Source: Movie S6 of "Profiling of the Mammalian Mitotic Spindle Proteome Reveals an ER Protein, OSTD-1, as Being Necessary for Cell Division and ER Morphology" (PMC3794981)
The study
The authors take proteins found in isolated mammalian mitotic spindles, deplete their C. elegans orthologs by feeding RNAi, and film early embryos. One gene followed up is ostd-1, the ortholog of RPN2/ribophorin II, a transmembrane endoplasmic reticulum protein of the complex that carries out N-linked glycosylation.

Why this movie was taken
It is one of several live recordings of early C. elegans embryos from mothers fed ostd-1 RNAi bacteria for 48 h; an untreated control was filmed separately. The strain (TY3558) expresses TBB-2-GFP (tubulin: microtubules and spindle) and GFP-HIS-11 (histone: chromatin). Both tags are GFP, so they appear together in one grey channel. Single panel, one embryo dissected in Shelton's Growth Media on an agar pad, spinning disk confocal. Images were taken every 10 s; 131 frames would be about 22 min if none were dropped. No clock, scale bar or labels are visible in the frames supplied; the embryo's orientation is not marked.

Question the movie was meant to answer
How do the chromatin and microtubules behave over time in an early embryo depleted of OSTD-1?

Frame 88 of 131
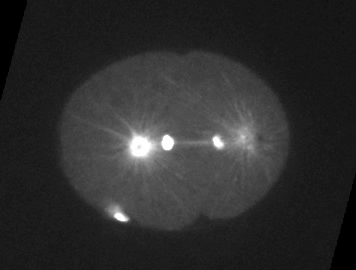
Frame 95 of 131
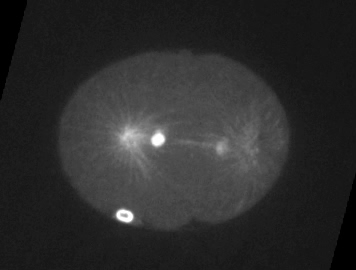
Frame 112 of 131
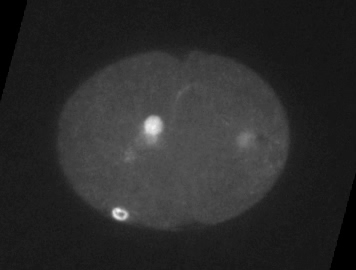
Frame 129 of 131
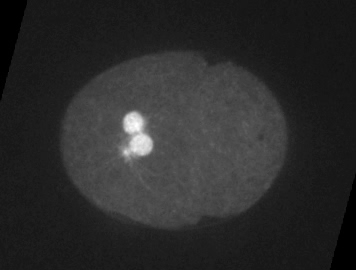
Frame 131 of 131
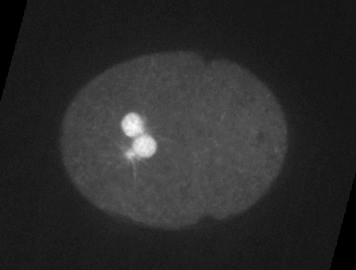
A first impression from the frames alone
The single anterior chromatin mass becomes two equal, unfused nuclei. Seen: anterior chromatin is one compact body through anaphase and looks like one round nucleus at frame 105. At frame 108 it is bilobed. A blurred body then sits beside the sharp nucleus at frames 112-119, while the posterior nucleus is still visible until about frame 116, and both are sharp and similar in size by frame 123. Because the blurred body coexists with the posterior nucleus and with the polar body, neither explains it easily. Known: parental genomes can be enclosed separately when the pronuclear envelopes between them fail to open [PMC7544505]. Inference: equal sizes suggest roughly equal genomes, fitting the two compact chromatin groups that the notes report at about frame 63. An ER-membrane protein is a plausible cause, because the envelope is continuous with the ER.

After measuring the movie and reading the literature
Anterior daughter cell ends with two nuclei
In this one worm embryo depleted of an ER protein, the anterior half rebuilds two touching nuclei instead of one, a kind of defect the source paper already counts in 11 of 14 two-celled embryos.

First, what could not be tested. No movie here marks paternal chromosomes or the envelope in this embryo, so the first reader's explanation has no direct test. Its one available proxy, a gap in the metaphase plate, came out against it: 0.00 in 4 of 4 frames 71-76.

What is seen is simple. After the first division of a worm zygote each daughter normally rebuilds one nucleus. In this embryo, the anterior half has two touching round nuclei in 12 of 12 frames from 120 to 131. They are similar but not equal (515 and 420 pixels at the end, the larger inflated by an aster), and the dip between them deepens overall, so they do not fuse in the time filmed.

They did not arise by one nucleus splitting. At frames 96-107 a blurred cap already sits above the sharp nucleus; both lobes are sharp at 108-109; then the upper is sharp and the blur lies below, with a jump in centroid. The focus moved between two neighbours, probably present since early telophase. The posterior nucleus and polar body coexist with them, so neither was the source.

All 3 of 3 other histone-tagged RNAi movies have more than one nuclear body on a side, but only S5 has a clean pair; S3 is bilobed and S7 has clusters. The single control opened is lobed only briefly.

Are the two nuclei the two parental genomes? S5 keeps a shallow notch to anaphase (0.10-0.13) while the control's falls from 0.09 to 0.00, and persisting pronuclear envelopes are known to yield such pairs, even in one daughter. But this embryo has no notch, S7 has too many nuclei, and no clear posterior pair is visible. I put it at 0.3, below the authors' account at 0.6.

The source paper already reports the phenotype: 11 of 14 two-celled embryos with small micronuclei, shown for S5 in Figure 3B j and read as failed karyomere fusion through an ER effect on the envelope. An earlier study of the same complex also shows an ostd-1 cell with two nuclei and two micronuclei. What is left is that Figure 3B o catches this embryo while one nucleus is out of focus. The finding is real but ordinary, so I score it low.

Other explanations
1) Parental genomes kept apart (first reader), about 0.3. For: two groups at frames 62-63 before the plate forms; in S5 the notch is 0.08, 0.11, 0.10, 0.13 at frames 72, 74, 76, 77 and leads on to the anterior pair; a persisting pronuclear envelope is known to give paired nuclei, sometimes in one daughter only. Against: main notch 0.00 in 4 of 4; the control starts at 0.09 (frame 20), as deep as S5 at 72, and only then falls to 0.04 and 0.00, so early grouping is normal; 1 S5 embryo against 1 control, with small differences in saturated pixels; no clear posterior pair in either movie.
2) Second nucleus arrives from the posterior after failed cytokinesis, under 0.02. Posterior nucleus is visible to about frame 115-116; both anterior lobes are already sharp at 108-109.
3) Polar-body chromatin, under 0.03. Polar body coexists to frame 119; a retained extra polar nucleus is not formally excluded.
4) Focus artefact: explains the apparent split (about 0.95), not the pair itself (under 0.02).
5) Normal transient lobing, under 0.03. Control AB is lobed at frames 39-44 but round by 46-48, about 3.5 min after anaphase onset; the main pair is still separate at 131, about 9 min after (nominal 10 s frames).

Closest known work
PMC3794981 (source, opened) is nearest: same RNAi, same phenotype class 11/14, same ER idea. Left as new: that this particular embryo has the pair, and an unproved different cause.
PMC3653792 (opened by passages): RIBO-1 and OSTD-1 knockdowns cause chromosome missegregation and trailing DNA; multinucleate cells after failed cytokinesis; one ostd-1 cell with two nuclei and two micronuclei after trailing DNA. Same gene, different route; no parental separation in the passages read.
PMC7544505 (opened by passages): persistent lamina/envelope keeps parental sets apart, giving paired nuclei. Same geometry, different gene.
PMC8956289 (opened by passages): lmn-1 8A gives double-paired (8%) or single-paired (9%) embryos, greatly increased when cortical pulling is reduced; attributes paired nuclei to earlier studies too, including one on Rab5 and ER structure and one on ER sheets and envelope breakdown. So paired nuclei from ER-related defects are a known kind.
PMC10355831: abstract only.

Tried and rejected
First automated plate-notch measure failed its positive control (S5 notches scored near zero, asters merged) and was replaced by a profile summed across a tight plate mask, which detects S5 but has saturated pixels (21-134 per window), so depths are lower bounds and small differences are weak. The window cuts off one end of S5 frame 72 and of control 22. Watershed at frames 108-109 returned one object, so the two lobes there are visual. Control nucleus merged with its aster after frame 51: no size comparison with control. Loss of the second S5 nucleus after frame 108 was not read as fusion: it blurs while its partner stays sharp, though fusion out of plane is not excluded. S10 was not used as a match because its pronuclei separated before mitosis.

